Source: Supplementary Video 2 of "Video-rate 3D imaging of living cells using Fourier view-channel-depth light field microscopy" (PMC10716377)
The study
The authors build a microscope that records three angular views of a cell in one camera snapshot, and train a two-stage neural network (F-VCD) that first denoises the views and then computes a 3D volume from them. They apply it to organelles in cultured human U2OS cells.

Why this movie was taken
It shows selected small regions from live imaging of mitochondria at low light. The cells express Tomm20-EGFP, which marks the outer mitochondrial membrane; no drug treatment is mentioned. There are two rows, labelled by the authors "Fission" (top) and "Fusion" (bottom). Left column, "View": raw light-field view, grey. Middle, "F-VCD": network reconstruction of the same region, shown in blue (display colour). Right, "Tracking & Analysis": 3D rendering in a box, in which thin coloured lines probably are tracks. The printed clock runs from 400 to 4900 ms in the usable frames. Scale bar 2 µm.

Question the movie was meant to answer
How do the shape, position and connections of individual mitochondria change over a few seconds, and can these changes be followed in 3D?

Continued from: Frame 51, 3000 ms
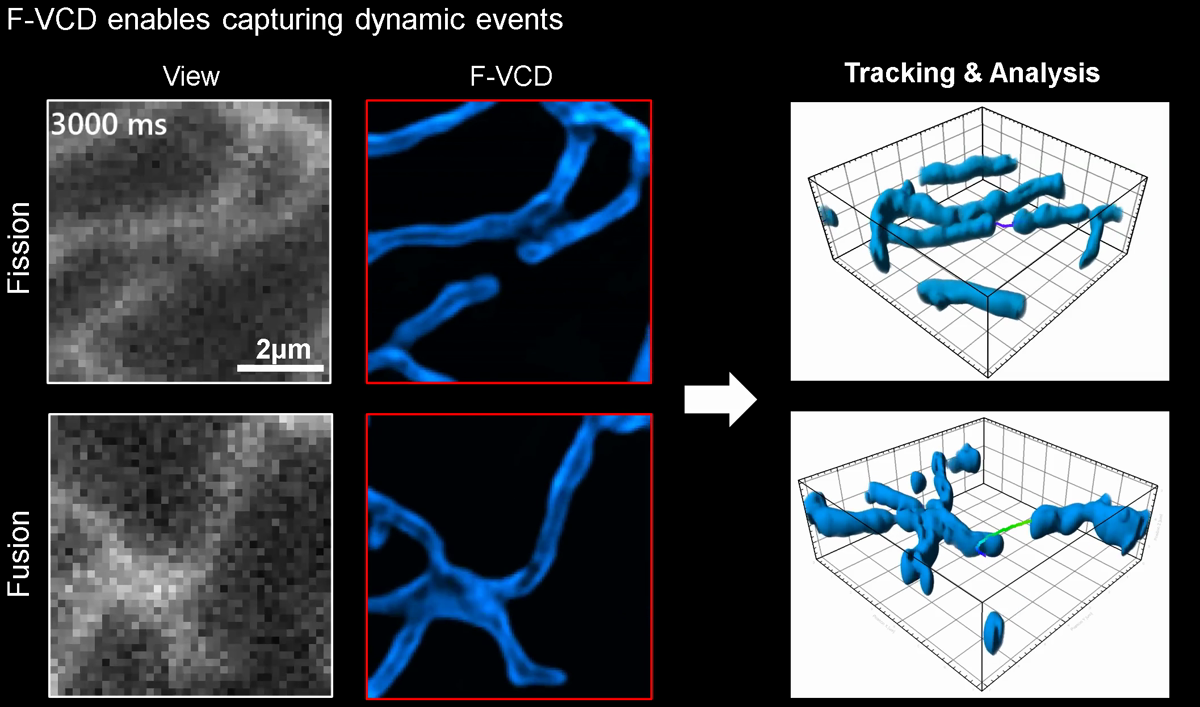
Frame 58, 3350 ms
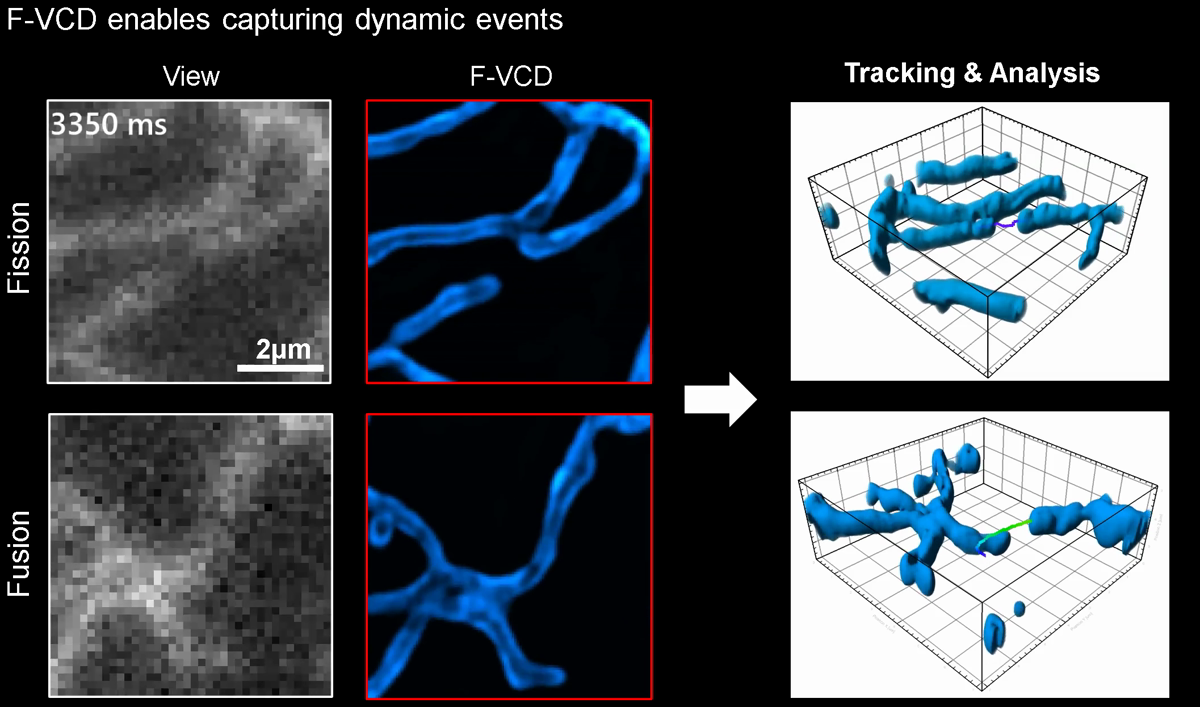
The two mitochondria in the fission region keep their contact, but it shifts from the lower tubule's side to its newly made end. At 3000 ms this tubule still carried a blunt, hooked stub past the junction. The stub shortens and rounds up over the interval, and by 3350 ms the end curves into the upper tubule's bend, turning the four-armed junction into a nearly three-armed one. The tip is probably relaxing after the cut while a tether holds it. End-to-side fusion would look similar, but a paler patch at the contact and the earlier flickering cleft leave merged outer membranes unproven. The opposite cut end barely moves and stays about 0.8 µm away, so the division holds.

In the fusion region, the joined tubule stays continuous for a full second now, further favouring outer-membrane fusion over passing contact. The former partner develops a swelling from about 3150–3200 ms, widening from roughly 0.7 to 0.95 µm, perhaps reflecting local membrane or matrix rearrangement. Its raw Tomm20 signal begins to rise with it, so the change is probably not reconstruction noise alone. The curled body beside another hub arm now appears as a small ring attached to it, and the late-running 3D rendering still shows the approach.

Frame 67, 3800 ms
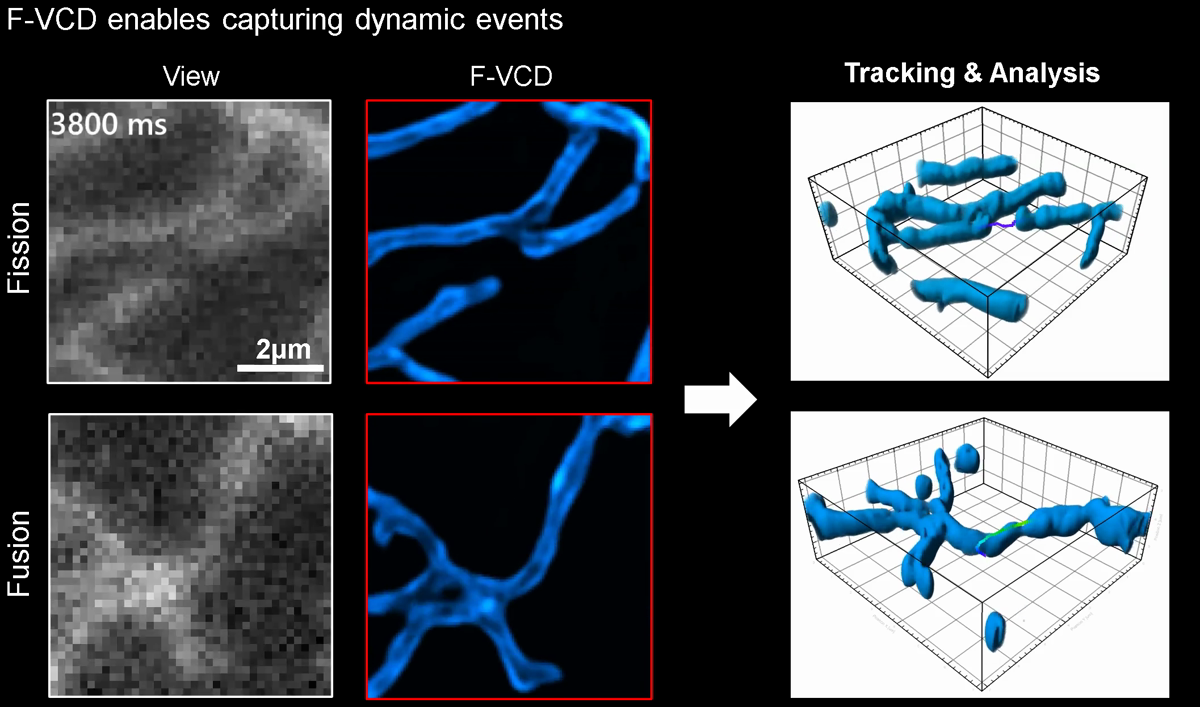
The joined mitochondrion in the fusion region remains one tubule, and the 3D rendering now reaches the joining as well. There the hub-side tip lengthens toward the partner and meets it between 3700 and 3800 ms, but this repeats, step for step, the approach the reconstruction showed about 1.5 s earlier. It is therefore the same event drawn late, not a slow strengthening of the neck or a second joining. The raw view agrees, since its signal across the former gap had levelled off by about 2300 ms and does not rise as the rendering closes. This supports joining near 2300 ms, although tight overlap and the state of the inner membranes remain undecided. The curled branch on another hub arm opens from a loop into a hook, so the network is still moving.

In the fission region, the cut ends remain apart by about 0.85 µm, and the upper and lower tubules keep their contact through the newly made end. The lower tubule stays connected to the other mitochondrion at its far end, so the division remains a single cut.

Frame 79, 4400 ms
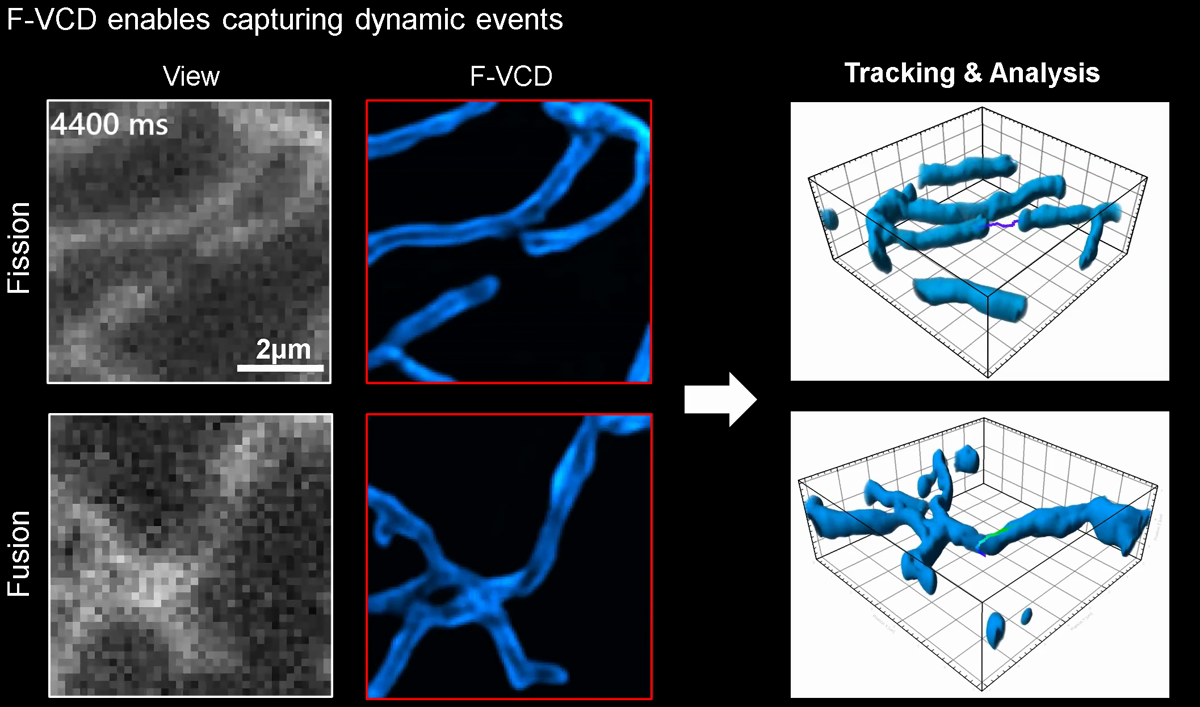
The fusion region's joined mitochondrion behaves as one organelle: its tubule stays continuous in the reconstruction for another 0.6 s, about 2 s in all. A transient touch would have had time to part, so this favours a shared outer membrane, though OPA1-driven inner-membrane fusion remains invisible. The delayed 3D rendering also holds the two together. The former partner's swelling persists and its walls look more widely spaced, possibly because membrane or matrix is still redistributing; the raw Tomm20 signal there is also higher than before the swelling. The clear space inside the hub darkens and widens by 4400 ms, perhaps as its tubules spread apart, but the noisy raw view cannot confirm this.

In the fission region, the first division holds, with about 0.9 µm between the cut ends. The newly made end now rests beside the upper tubule with a slimmer contact. This suits loosening apposition or a tether better than fused outer membranes, but complete release is not evident.

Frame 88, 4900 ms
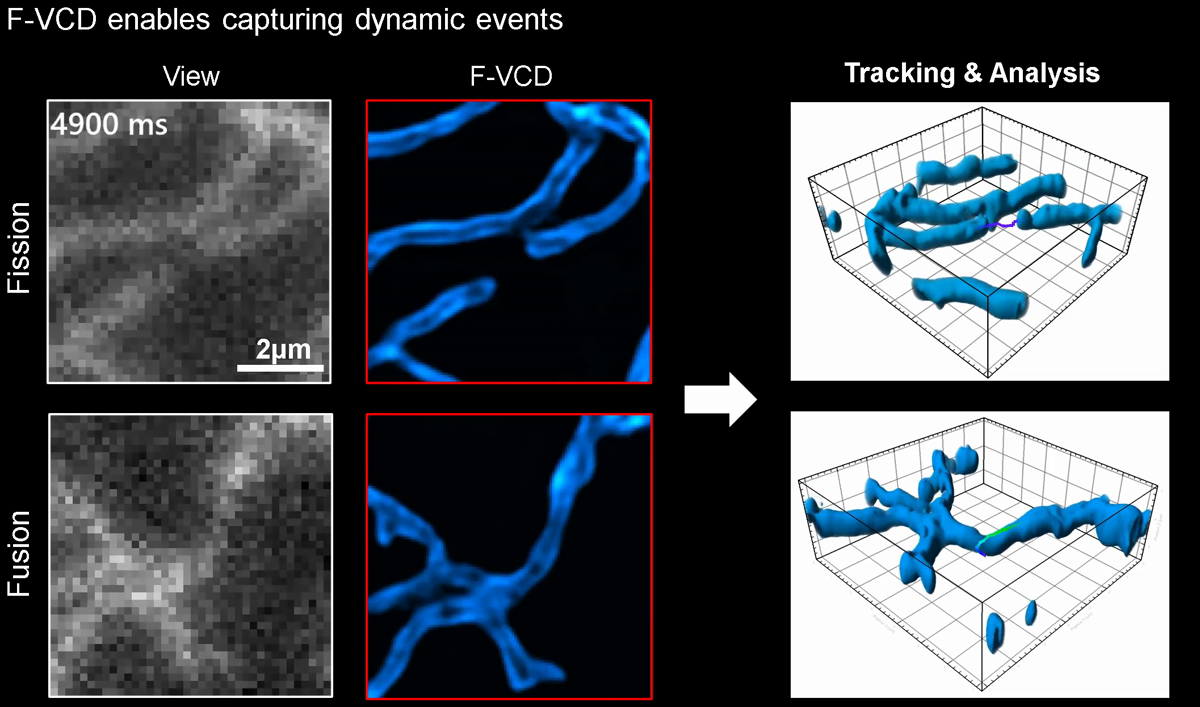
The two outcomes persist to the end of the record: one mitochondrion stays divided and another pair stays joined. In the fission region, the cut ends remain about 0.9 µm apart, 3 s after they separated, which supports completed outer-membrane division. The raw signal at the cut has also fallen most of the way to background while the tubule nearby stays level, so the loss does not rest on the network alone. The newly made end lifts off the upper tubule from about 4650 to 4850 ms, with a gap as dark as background, but a slim bridge returns at 4900 ms. Such reversible contact with little movement suits apposition or a loose tether better than stable fusion.

In the fusion region, the joined tubule has been continuous in the reconstruction for about 2.5 s, so outer-membrane fusion is the best reading. Its contour becomes more uneven around the earlier swelling, perhaps as membrane or matrix redistributes, without showing a new break. The hub's opening stays open and draws out into a slit between its tubules, so their spreading apart has lasted half a second, although the raw view is too blurred to confirm it. Whether the inner membranes divided or joined remains unanswered.

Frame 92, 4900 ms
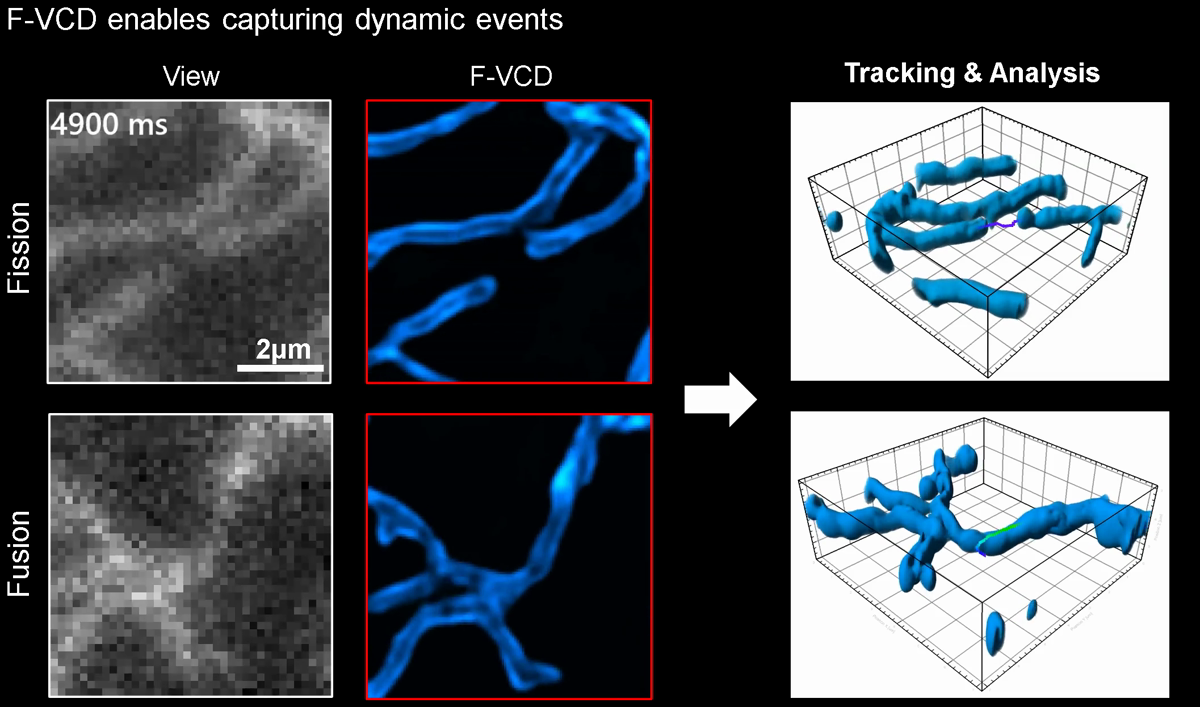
Neither mitochondrial pair changes its outcome: the cut mitochondrion stays divided and the joined pair stays one tubule, in both the reconstruction and the 3D rendering. The clock and raw view appear frozen at 4900 ms while the other panels still vary slightly, so I cannot give these last changes a rate, check them against raw signal or add them to the time each outcome has lasted.

In the fusion region, the swelling on the former partner narrows slightly and looks more like two closely apposed strands beside a spot of denser Tomm20 signal. This could be a folded or overlapping tubule rather than the redistributing membrane or matrix I suggested earlier, but the shift is close to the reconstruction's flicker. The other hub arms keep their layout. In the fission region, the newly made end still lies against the upper tubule with only a marginal link, consistent with loose apposition rather than fusion.

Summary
Mitochondria in these U2OS cells form a tubular network that is continually moved, cut and joined. From other work, motors pull tubules along microtubules, Drp1 divides them, and mitofusins and OPA1 join their outer and inner membranes.

In the fission region, the lower tubule touched its upper neighbour faintly at about 600–700 ms and firmly from about 900 ms, making a four-armed junction. Beside it, the lower tubule thinned by 1300 ms and first appeared broken at 1450 ms. A thin neck returned at 1700–1750 ms, and lasting separation followed by 1850 ms. The ends were about half a micrometre apart at 1950 ms and 0.9 µm at 4900 ms. The contact with the neighbour persisted with flickers until the new end lifted off at 4650–4850 ms, then touched again.

In the fusion region, a hub arm uncurled, swung and lengthened toward a nearly stationary partner. The two met end to end at about 2300 ms, looked like one tubule by 2500 ms, and stayed joined.

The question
The movie answers partly. It clearly shows that mitochondria can bend, extend and change connections within seconds. The frames at 400, 1450 and 2700 ms show a continuous tubule, its first apparent break and its division, and the raw signal at the cut falls most of the way to background by the end. Joining near 2300 ms is also supported by the raw view, where signal in the gap rises and then stays level. The 3D renderings follow the same reconstruction but run late, by about 0.3 s for fission and 1.5 s for fusion. They show that the events can be followed in 3D, yet cannot time them or confirm them independently. Fine necks rest on the network's reconstruction of noisy views, Tomm20 cannot report inner-membrane division or fusion, and each event is seen only once.

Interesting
First, the tubule divided right beside a contact with another mitochondrion that had firmed about half a second before the first apparent break. The contact might anchor the tubule so that tension concentrates nearby, or mark a shared ER or cytoskeletal site. The proximity is fairly clear, but cause is a guess from one event. Labelling Drp1, ER and microtubules across many divisions would test it.

Second, joining was one-sided: the hub arm closed a gap of nearly 2 µm while its partner barely moved. Motor pulling at the tip seems likely, with moderate confidence, although the last 0.6 µm closed too fast for this alone and a dim tip probably ran ahead. Imaging microtubules, then depolymerising them or acutely blocking kinesin or dynein, would test it.

Third, after joining, the former partner swelled from about 3200 ms, from roughly 0.7 to 0.95 µm wide, and later showed a denser Tomm20 spot. The raw signal there rose by about 15%, so something probably did change. Membrane or matrix could be redistributing, or a tubule folding over itself; confidence in either is low. A photoactivatable matrix marker with super-resolution imaging would distinguish these and test for content mixing.

